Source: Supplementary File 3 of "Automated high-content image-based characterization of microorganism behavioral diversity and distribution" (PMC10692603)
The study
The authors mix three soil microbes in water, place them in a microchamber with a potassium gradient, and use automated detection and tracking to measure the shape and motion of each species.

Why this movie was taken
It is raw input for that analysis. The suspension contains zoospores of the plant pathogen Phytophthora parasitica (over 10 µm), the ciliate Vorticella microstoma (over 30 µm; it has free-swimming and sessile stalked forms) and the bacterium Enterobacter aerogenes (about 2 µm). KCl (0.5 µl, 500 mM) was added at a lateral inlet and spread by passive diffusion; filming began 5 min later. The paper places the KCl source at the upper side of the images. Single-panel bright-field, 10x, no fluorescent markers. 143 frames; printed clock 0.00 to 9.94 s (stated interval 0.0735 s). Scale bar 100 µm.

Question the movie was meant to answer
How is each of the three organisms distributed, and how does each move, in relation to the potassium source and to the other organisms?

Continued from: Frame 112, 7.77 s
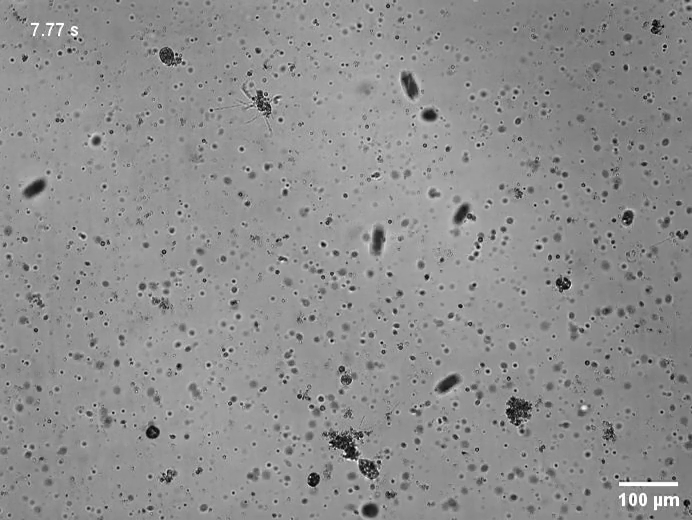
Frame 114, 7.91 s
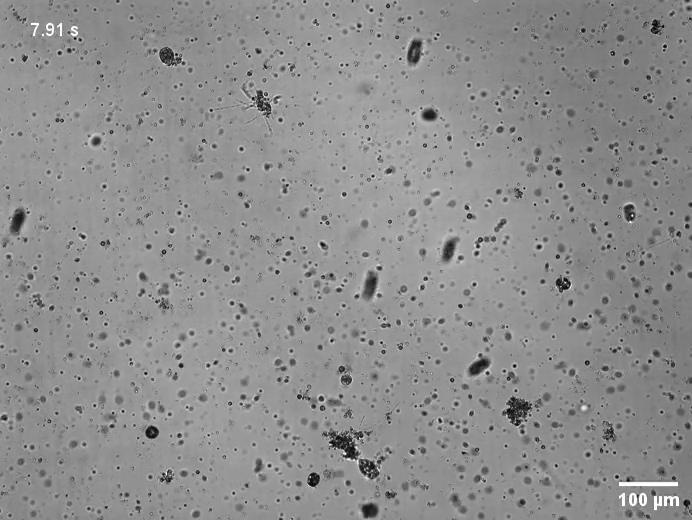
The ciliates' headings keep oscillating, and the middle ciliate now weaves around a new mean course. Having swung sideways after its turn, its axis and course steepen by about 35° until it runs within about 20° of straight away from the potassium side, as it speeds up from about 430 to 465 µm/s. Its helical rhythm therefore carries on after the change of direction. The third cell still climbs at about 410 µm/s, its axis passing through straight toward the source and tipping slightly to the opposite side. This supports precession over deflection by the unmoved round body.

The oblique descending cell holds 445-470 µm/s, also steepening. The faster descending cell keeps about 575 µm/s, and the newest arrival weaves obliquely toward the source at 415-450 µm/s.

Several zoospore-sized cells beside the oblique descender's path close into short rows. Its flow may contribute, but a small body just behind it barely moves, so independent swimming or overlap at different depths is likelier. The translucent oval pivots within about 10 µm.

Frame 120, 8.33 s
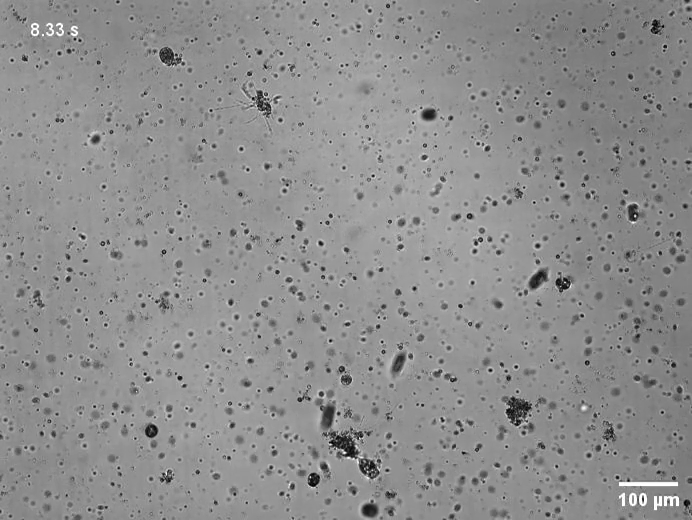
The remaining ciliates keep their helical rhythm. The middle one exits sideways soon after 8.05 s, still on the descending course it took up at about 7.4 s. It has held that course for well over one weave, so its turn was a lasting change of about 80° in mean course, from an oblique climb to an oblique descent. The third exits on the potassium side.

The oblique descending cell holds about 460-550 µm/s. The faster one averages 570 µm/s and its course swings from roughly 30° oblique to nearly straight away from the source. It skims a small round body, which stays put, and reaches the edge of the large granular clump without slowing; whether it turns there is not yet visible.

The newest arrival, climbing toward the source at about 430 µm/s, completes one cycle: its axis steepens from about 50° oblique to 20-25° and tips back to 40-50° within 0.35 s, matching the third cell's earlier rhythm. No shared gradient response emerges.

The translucent oval pivots almost in place. The zoospore-sized cells reshuffle without net drift, and the short rows beside the oblique descender's path have dispersed, favouring chance alignment.

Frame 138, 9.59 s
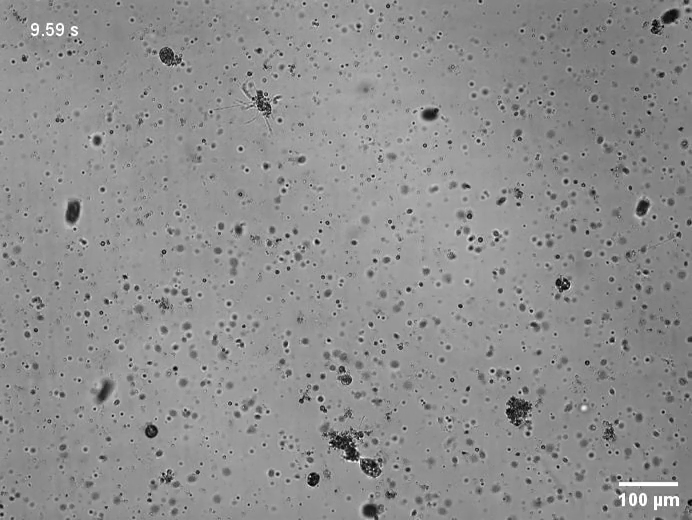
The ciliates meet a dense granular clump without stopping to explore it. The fast descending cell skirts its edge at about 580 µm/s and leaves on the far side. The oblique descender apparently crosses the narrow bridge between the clump and its attached granular oval at about 500 µm/s. Neither structure is displaced, so it probably passed at another depth, and it leaves still heading away from the potassium side.

The climbing cell alternates between steep and oblique axes through about three cycles of roughly 0.42 s while advancing at 390-480 µm/s, the best support yet for steady helical precession. It then drops to about 300 µm/s as its profile shortens while it passes over the clump near the source-side corner. This may be an out-of-plane phase or a response to the clump.

Two swimmers enter by 9.17 s and climb toward the source, one near 570 µm/s, the other slowing from about 490 to 345. They could be returning leavers, so traffic remains two-way. A much smaller dark cell also runs almost straight from beside the large clump toward the source at about 340 µm/s, well above the 130 µm/s of the zoospores around it.

The translucent oval wobbles within about 15 µm. Some zoospore-sized cells gather loosely beside a fixed round body, perhaps by chance, without wider net drift.

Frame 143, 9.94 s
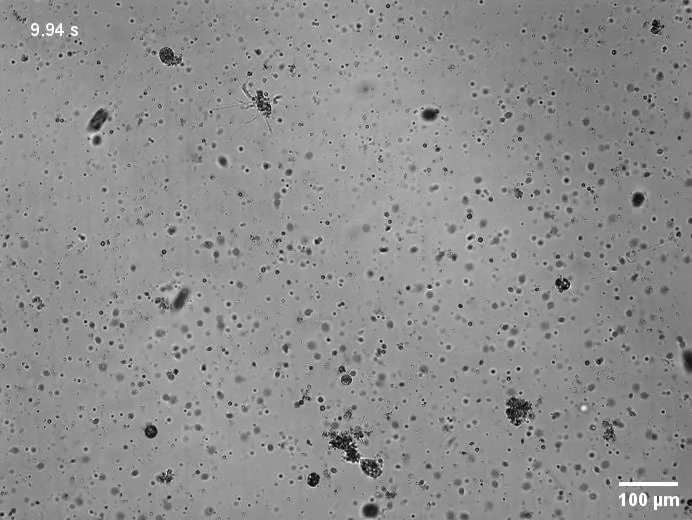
The swimming ciliates end the movie as they began, weaving at full drive without visibly committing to the potassium source. The left one swims toward it at 440-525 µm/s and swings its body and course by about 40° to one side as it passes a round body, which does not move. The lower-left one averages about 590 µm/s; its axis tips from about 30° to 50-55° oblique and back to 30° in some 0.3 s while it skims a small clump, a quicker version of the helical rhythm on a faster cell. The cell that slowed over the corner clump leaves within 0.14 s, so any response there was brief. Another ciliate enters opposite.

The small dark cell continues almost straight toward the source at about 340 µm/s. In other work Phytophthora zoospores reach up to 250 µm/s (PMC9068220), and those here swim at about 130, so a small ciliate is more likely. The zoospores reshuffle around settled neighbours without net drift and still leave the source-side zone nearly empty of swimmers.

The translucent oval pivots to a rounded profile and edges toward the source. Ten seconds show no attraction or repulsion of the ciliates. The zoospores' distribution fits repulsion that happened before filming, which a potassium-free control would have to confirm, and the bacteria remain too small to follow.

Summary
Three kinds of motion share the water layer. Barrel-shaped ciliates, probably Vorticella telotrochs, use a ciliary girdle to run mostly at 350-600 µm/s. Early on, some slow and turn before departing (0.84-1.75 s). Later runs are largely continuous, and body axis and course swing together, repeating every 0.3-0.65 s (3-4, 6-7 and 8.3-9.9 s). This fits helical swimming: uneven thrust becomes a weave around a fairly straight mean course. One cell changes its mean course by about 80°, from an oblique climb to an oblique descent, as it crosses a round body at 7.3-7.5 s, and keeps the new course until it leaves near 8.1 s. Two cells pass closely at 7.42 s without stopping.

Zoospores swim in nearly straight runs at about 130 µm/s among many immobile small bodies, without shared drift. Almost none swim in an oblique band along the source side.

A few fixed bodies stir the water. Small particles circulate slowly around them, probably in feeding currents of sessile Vorticella. The translucent oval ends about 100 µm nearer the potassium side, while a thread and faint ring beside its starting place stay fixed. It is therefore probably a slow swimmer, and no stalk contraction was seen.

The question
The movie answers this partly. Ciliates cross the whole field, heading both toward and away from the source at similar speeds (5.32, 6.72, 7.63 and 9.94 s), so no attraction or repulsion is established for them. Zoospores are different: swimmers are nearly absent within about 160 µm (one end) to 400 µm (other end) of the source-side edge, throughout the ten seconds, although immobile bodies are as common there as elsewhere. The study's two other movies of the set show the same gap. This fits negative chemotaxis to potassium known from other work (PMC7409359), completed before filming, but potassium is unseen, cells may also have been immobilised there, and there is no potassium-free control. Ciliates pass clumps and other cells with little lasting response, with the possible exception of the turn at the round body. Enterobacter cannot be distinguished or followed at this magnification.

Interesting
1. Zoospores may hold the margin by turning back. Of tracked cells heading toward the source, 8 of 70 near the margin ended heading away, against 6 of 194 deeper in the field. The margin was drawn from the same tracks, so this is only suggestive. Longer tracking with KCl, without it, and with an osmotic control would test it.

2. The stationary granular cell on the right and the granular oval beside the large clump, with a dark round body next to it, sit in slow vortices, with particles commonly at 5-20 µm/s. Oral cilia of sessile Vorticella are known to drive feeding flows (PMC6189993), so these bodies are probably feeding. Confidence is moderate, because the cilia are not resolved. Higher magnification, tracer particles and a tap to trigger stalk contraction would test it. If right, the slow flow could also stir the potassium gradient.

3. The ciliates' helical rhythm could let them sample a gradient sideways and steer by adjusting it. The rhythm is likely, but its sensory use is a guess. Three-dimensional high-speed tracking with and without KCl would test it.

4. The clump nearer the source bears fine radiating threads that barely move. They could be germ tubes from clustered Phytophthora cysts, Vorticella stalks, or debris. My confidence is low. Cell-wall staining, species-specific probes and hour-long filming for tip growth would distinguish them.

